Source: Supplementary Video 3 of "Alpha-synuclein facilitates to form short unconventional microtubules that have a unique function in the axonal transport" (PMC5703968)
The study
The authors study proteins that bind microtubules in nerve cells, mainly the synucleins, and ask how they relate to microtubules and to transport along axons. They use cultured dorsal root ganglion (DRG) neurons, probably mouse (the species is not stated for this movie), and purified proteins.

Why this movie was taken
Tagged synucleins were filmed in the same type of neuron, and two other microtubule-associated proteins, tau and doublecortin (DCX), were filmed for comparison. Each is fused to the red fluorescent protein mCherry, shown here in grey, so brightness reports where the tagged protein is. No other treatment is described. The movie has two parts, one after the other: first a neuron labelled "Tau", then one labelled "DCX". Each shows a neurite (axon); the arrow marks the direction of the cell body (soma), to the left. Live imaging at 37 °C with an EM-CCD camera, 24–48 h after introducing the constructs. Playback is 5× real speed; the frame interval is not stated and no clock is printed. Scale bar 5 µm.

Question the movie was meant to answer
How are tagged tau and tagged DCX distributed along the neurite, and does either signal change position over time?

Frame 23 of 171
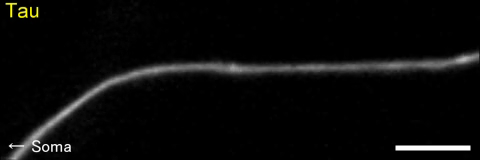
The axon of this sensory neuron is held open and supplied by a bundle of overlapping microtubules, mostly with plus ends pointing away from the soma in axons generally. Kinesins and dynein carry vesicles along these tracks, while many cytosolic proteins move much more slowly. Tau binds along the microtubule lattice through its repeat domain; single-molecule work in other neurons shows it dwelling only briefly at each site before hopping or diffusing to another, so a steady overall pattern can hide rapid exchange. The experiment asks whether mCherry-tagged tau stays evenly spread, or gathers into packets that travel, as a cargo would.

At this moment tau fills the whole visible stretch of axon without a gap, following its bend, as expected if it coats a continuous microtubule bundle. The signal is somewhat stronger in the segment toward the soma, and there is one small bright spot in the mid-axon and a brighter stretch at the distal end. These could be local thickening of the axon, denser microtubules or a real accumulation of tau. The axon is too thin here to resolve single microtubules, so free cytosolic tau could look much the same, and one frame cannot show whether anything moves.

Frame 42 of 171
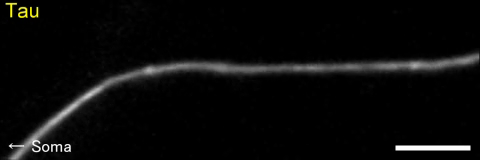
Two local concentrations of tau travel toward the soma while the rest of the tau stays spread continuously along the axon. The mid-axon spot covers roughly 5 to 6 µm and the distal one about 3 µm, and the axon behind each returns to its ordinary brightness. Both move unevenly: the mid-axon spot advances, slows, then makes a longer step, with the distal spot showing a broadly similar rhythm. This makes fixed thickenings or stable patches of dense microtubules unlikely explanations for these spots.

Directed movement with pauses, toward the soma, fits dynein-driven transport if microtubule plus ends point away from it. Whether tau itself is the cargo is unclear. Each spot is about one and a half times as bright as the axon beside it, yet the axon is not measurably wider there for most of this interval; only at the end does it look slightly thicker at the mid-axon spot. Tau may therefore ride on a small moving structure, or an organelle near the resolution limit may carry a pocket of tau-rich cytoplasm. The steady background probably represents lattice-bound plus free tau, whose exchange is invisible here.

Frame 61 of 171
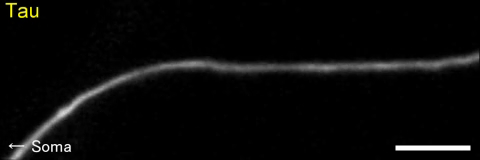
Both concentrations of tau keep moving toward the soma, each covering about 6 to 7 µm of axon without a lasting reversal. The distal one almost halts midway while the leading one keeps going, then runs faster than the leader. It crosses a brightening stretch of axon and reaches a fainter, nearly fixed patch of tau at the end, where it remains just resolvable. The shared rhythm therefore breaks down, which favours separate motor-driven carriers over movement of the whole axon.

A slight thickening, around 15% and close to the resolution limit, now travels with the leading spot, and the axon shifts sideways by about 0.1 to 0.2 µm near the bend as it passes. A bulky organelle hauled by dynein, perhaps a late endosome or autophagosome, could do this, though no organelle marker tests it. The second spot moves just as far without any measurable thickening, so bulk alone does not explain the tau concentrations, and tau may be attached to what moves.

The stretch the second spot has just crossed holds about a quarter more tau signal, relative to the distal axon, than before it arrived. The carrier may have left some tau there, or tau there may have redistributed independently. The continuous tau elsewhere persists, so most of the visible pool is not swept along.

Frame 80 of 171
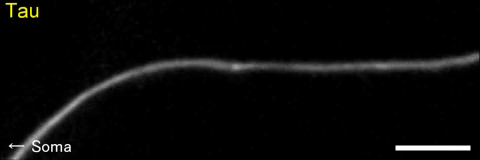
The leading carrier of tau reaches the soma-side edge and leaves the visible axon, while the second one, which entered from the distal end, continues toward the soma. The leading bulge advances a little over 2 µm before it exits. The small kink left behind it then smooths out, which supports a structure deforming a flexible axon as it passes.

The second spot runs through the faint mid-axon patch, and the patch stays where it was after the spot has gone. A moving tau concentration and a stationary one therefore occupy the same stretch of axon, so the patch is probably a local feature such as denser microtubules or slightly thicker axon. The spot travels about 6 µm in all, but most of this comes early; it slows roughly sevenfold and almost stalls near the start of the bend. A shift from run to pause without reversal fits dynein losing its pull, perhaps against an opposing kinesin or an obstacle, though motors are not labelled.

Farther out, the stretch that brightened as the second spot crossed it stays brighter after the spot has moved on, which fits tau left behind but does not prove it. Tau elsewhere remains continuous; its slight dimming near the soma could be photobleaching as well as the carrier's departure.

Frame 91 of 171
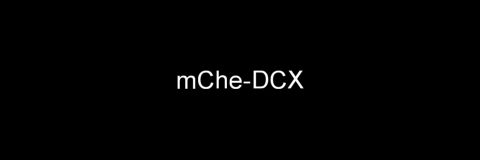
The tau neuron gives way to a title card for mCherry-DCX, so no cell is visible and nothing biological can be read here. When last seen, tau coated the axon continuously, and its second moving concentration had almost stalled near the bend, so whether that carrier restarted is unknown. Tau's visible pattern is therefore mostly a persistent spread, with two clear concentrations moving toward the soma.

DCX makes a useful comparison because it holds microtubules differently. In structural work with purified proteins, it sits in the groove between neighbouring protofilaments, where four tubulin dimers meet (PMC3549492), and stabilises the lattice, whereas tau's repeats run along the protofilament ridges. If moving concentrations also appear with DCX, passing organelles that widen the axon or displace its cytoplasm would become a likelier cause than tau-specific cargo. Their absence would be weaker evidence, since this will be a different neuron, possibly with different expression and traffic.

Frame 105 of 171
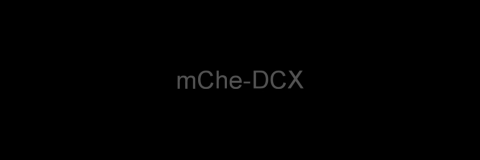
No neuron is visible during this interval. The DCX title is only fading out, so the dimming is an edit and not a loss of mCherry-DCX, and it says nothing yet about where DCX sits or whether it moves.

The DCX axon can be read against two expectations. If DCX mostly binds the microtubule bundle, or is simply free in the cytoplasm, it should fill the axon continuously, as tau did. If bulky organelles travelling toward the soma caused tau's moving bright spots, by widening the axon or gathering cytoplasm around them, DCX could show similar spots with a local bulge. A spot moving without a bulge would point more toward DCX riding on a carrier. In other work, DCX has been linked to the vesicle motor KIF1A, so movement away from the soma would also be worth noting, although no motor is labelled here.

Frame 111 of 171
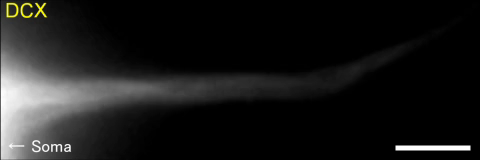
DCX spreads continuously from the cell body into this neurite, filling it past the bend with no discrete packet standing out. The signal is strongest where the neurite widens into the soma, and faint lengthwise streaks converge from there into the shaft. This is what DCX would look like on microtubule bundles funnelling out of the cell body, although folds or overlapping cytoplasm could give similar streaks, and free DCX would also fill the shaft.

DCX fades away from the soma as the neurite thins from about 1.5 µm to a fine process beyond the bend. A smaller volume probably explains part of this, and out-of-focus light from the thick soma adds to the proximal brightness, so the gradient does not show that DCX binds more densely there. This neurite is being viewed closer to its soma than the tau axon apparently was, which limits comparison. Movement cannot be judged from this first view.

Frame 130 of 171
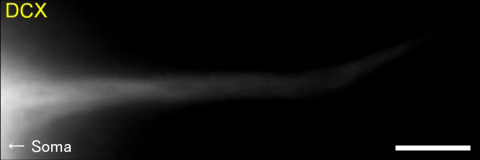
DCX holds its position along the neurite over this interval. No concentration forms or travels in either direction, and no local bulge passes along the shaft, unlike in the tau axon. The lengthwise streaks where the neurite leaves the soma keep their place and shape, so they mark a lasting structure, perhaps microtubule bundles coated with DCX, though a fold would persist too. Individual DCX molecules could still be binding, releasing and rebinding within this steady pattern.

The DCX signal dims gradually from the soma to the distal process, with no part brightening in return. This fits photobleaching better than protein moving elsewhere. The thin far end drops out of view for the same reason, probably without the neurite retracting.

The missing spots do not yet make tau's moving concentrations tau-specific. Organelles may simply not have passed, or they may squeeze through this wider neurite without deforming it and be masked by its bright DCX.

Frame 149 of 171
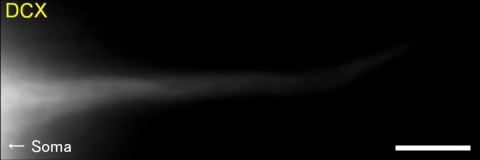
DCX still does not visibly move along the neurite, and its dimming continues without any stretch brightening in return. The whole neurite fades together and the faint distal process again appears shorter, which keeps photobleaching the likeliest cause. The streaks near the soma keep both their arrangement and their contrast against the surrounding DCX. The neurite meanwhile shifts sideways as a whole by only about 0.1 µm, so the structure they mark is lasting and nothing suggests that microtubule bundles are coming apart.

The longer watch makes the absence of carriers somewhat more informative. At the pace of tau's moving spots, and if both parts play at the same rate, a carrier could have crossed roughly 10 to 13 µm since this neurite appeared, yet none passes along the shaft, where a spot as bright relative to its surroundings as tau's would stand out. DCX therefore looks mostly like a stable, continuous pool, probably part microtubule-bound and part free. Sparse traffic, or small DCX-bearing vesicles hidden by that pool, remains possible.

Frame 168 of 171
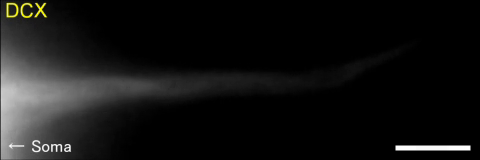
DCX stays as a fixed, continuous pool along the neurite to the end of this view, with no concentration or bulge travelling either way. The slight further dimming is again shared along its length, as photobleaching would produce. The distal process still follows the same path and reaches almost as far as before, which supports fading rather than retraction.

A steady pattern does not mean motionless molecules. DCX could be exchanging on and off microtubules, and a uniform pool could drift without showing it. In other work, the slowest class of axonal transport advances overall at about 0.2–3 mm a day (PMC5536153), roughly 0.1–2 µm per minute. Slow transport of this kind would be hard to see here; bleaching or photoactivating a short segment would test it.

Both proteins therefore mainly fill the neurite, and only tau showed concentrations moving toward the soma. With one neurite each, viewed at different distances from the soma, that difference may reflect passing organelles more than the proteins themselves. DCX could also reduce the traffic: in cultured neurons, extra DCX left more vesicles carrying the receptor TrkB stationary, and DCX lowers dynein's association with microtubules (PMC9799976). This movie does not test that effect.

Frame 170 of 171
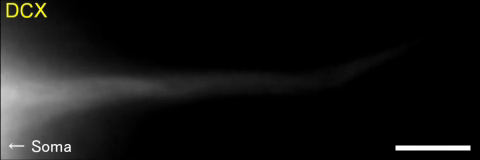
DCX does not visibly change here: it still fills the neurite continuously from the soma into the thin distal process, and no concentration or bulge moves along it. The interval adds little to the earlier evidence, because a carrier keeping the pace of tau's moving spots would have covered only about 0.6 µm, if both parts play at the same rate.

The view therefore ends with DCX as a persistent pool, which fits molecules exchanging between microtubules and the surrounding cytoplasm but does not show how much is bound. Free mCherry in the same neurons would help, since it would reveal how much of either pattern simply follows cytoplasmic volume. Pairing it with an organelle marker could test whether tau's moving spots were tau carried on an organelle or just tau-rich cytoplasm around one.

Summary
An axon's microtubule bundle anchors lattice-binding proteins while motors carry organelles along it. Tau and DCX can exchange between the lattice and cytoplasm, so a steady outline may hide molecular turnover. No clock is printed, so times are frame numbers.

From frame 23, tau fills the axon continuously, with a mid-axon spot and a distal one. Both travel unevenly toward the soma. The leading spot covers about 14.5 µm and leaves the view near frame 66, with a slight local thickening of the axon from about frame 40. The distal spot covers about 15 µm by frame 80 without measurable thickening; it passes through a faint fixed patch of tau that stays in place, then almost stalls. This probably reflects dynein-driven carriers, with tau attached or in cytoplasm around them. The continuous tau pool remains.

The view is black from frame 82 and a title card fills frames 91–106. From frames 111 to 170, DCX fills a neurite continuously from its soma, strongest at the wide base. It dims along its length, probably through photobleaching, and no carrier or bulge passes.

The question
The movie answers this partly. Both proteins spread continuously along the neurite. Most visible tau keeps its pattern, but two local concentrations move toward the soma (frames 23–80). Frames 23 and 80 alone could mislead, because each has a spot at nearly the same place; the intervening sequence shows that the first spot left and the distal one took its place. DCX shows no visible change of position along the neurite (frames 111–170), only fading.

The movie cannot separate bound from free protein, reveal exchange, or exclude slow transport of a uniform pool. With one neurite each, viewed at different distances from the soma, tau's moving spots cannot be called tau-specific. Extra DCX might itself quieten dynein traffic, since DCX lowers dynein's association with microtubules in other neurons (PMC9799976).

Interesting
First, tau's two spots average roughly 0.34 and 0.27 µm per frame. Edit timing shared with a clocked movie from the same paper suggests playback near 10 frames per second, which at 5× would mean about 0.5–0.7 µm/s; this rate is inferred. That is near the lower end of fast axonal transport (0.6–5 µm/s) and far above slow transport (up to about 0.1 µm/s; PMC5536153). An organelle passenger or displaced cytoplasm could explain it. I am confident of the movement but unsure of its cause. Film tau with LysoTracker or LC3 and free mCherry in separate cells, then inhibit dynein.

Second, the distal tau spot stalls almost exactly where the leading one was first seen, also moving slowly, beside a slight kink. This could be a preferred pausing site, such as a microtubule end or an obstacle. Confidence is low with two events. Kymographs of many carriers with labelled microtubule ends would test it.

Third, a stretch of axon becomes about a quarter brighter, relative to the distal axon, as the distal spot crosses it, and stays so to frame 80. The carrier may have left tau behind, or tau may have redistributed independently. Confidence is low with one event; photoactivating tau on a moving spot would show whether it is shed.

Fourth, DCX forms persistent streaks converging from the soma into the neurite. These may be microtubule bundles funnelling into the shaft; confidence is moderate to low because folds could look similar. Super-resolution tubulin imaging, a membrane marker and mild nocodazole would distinguish them.

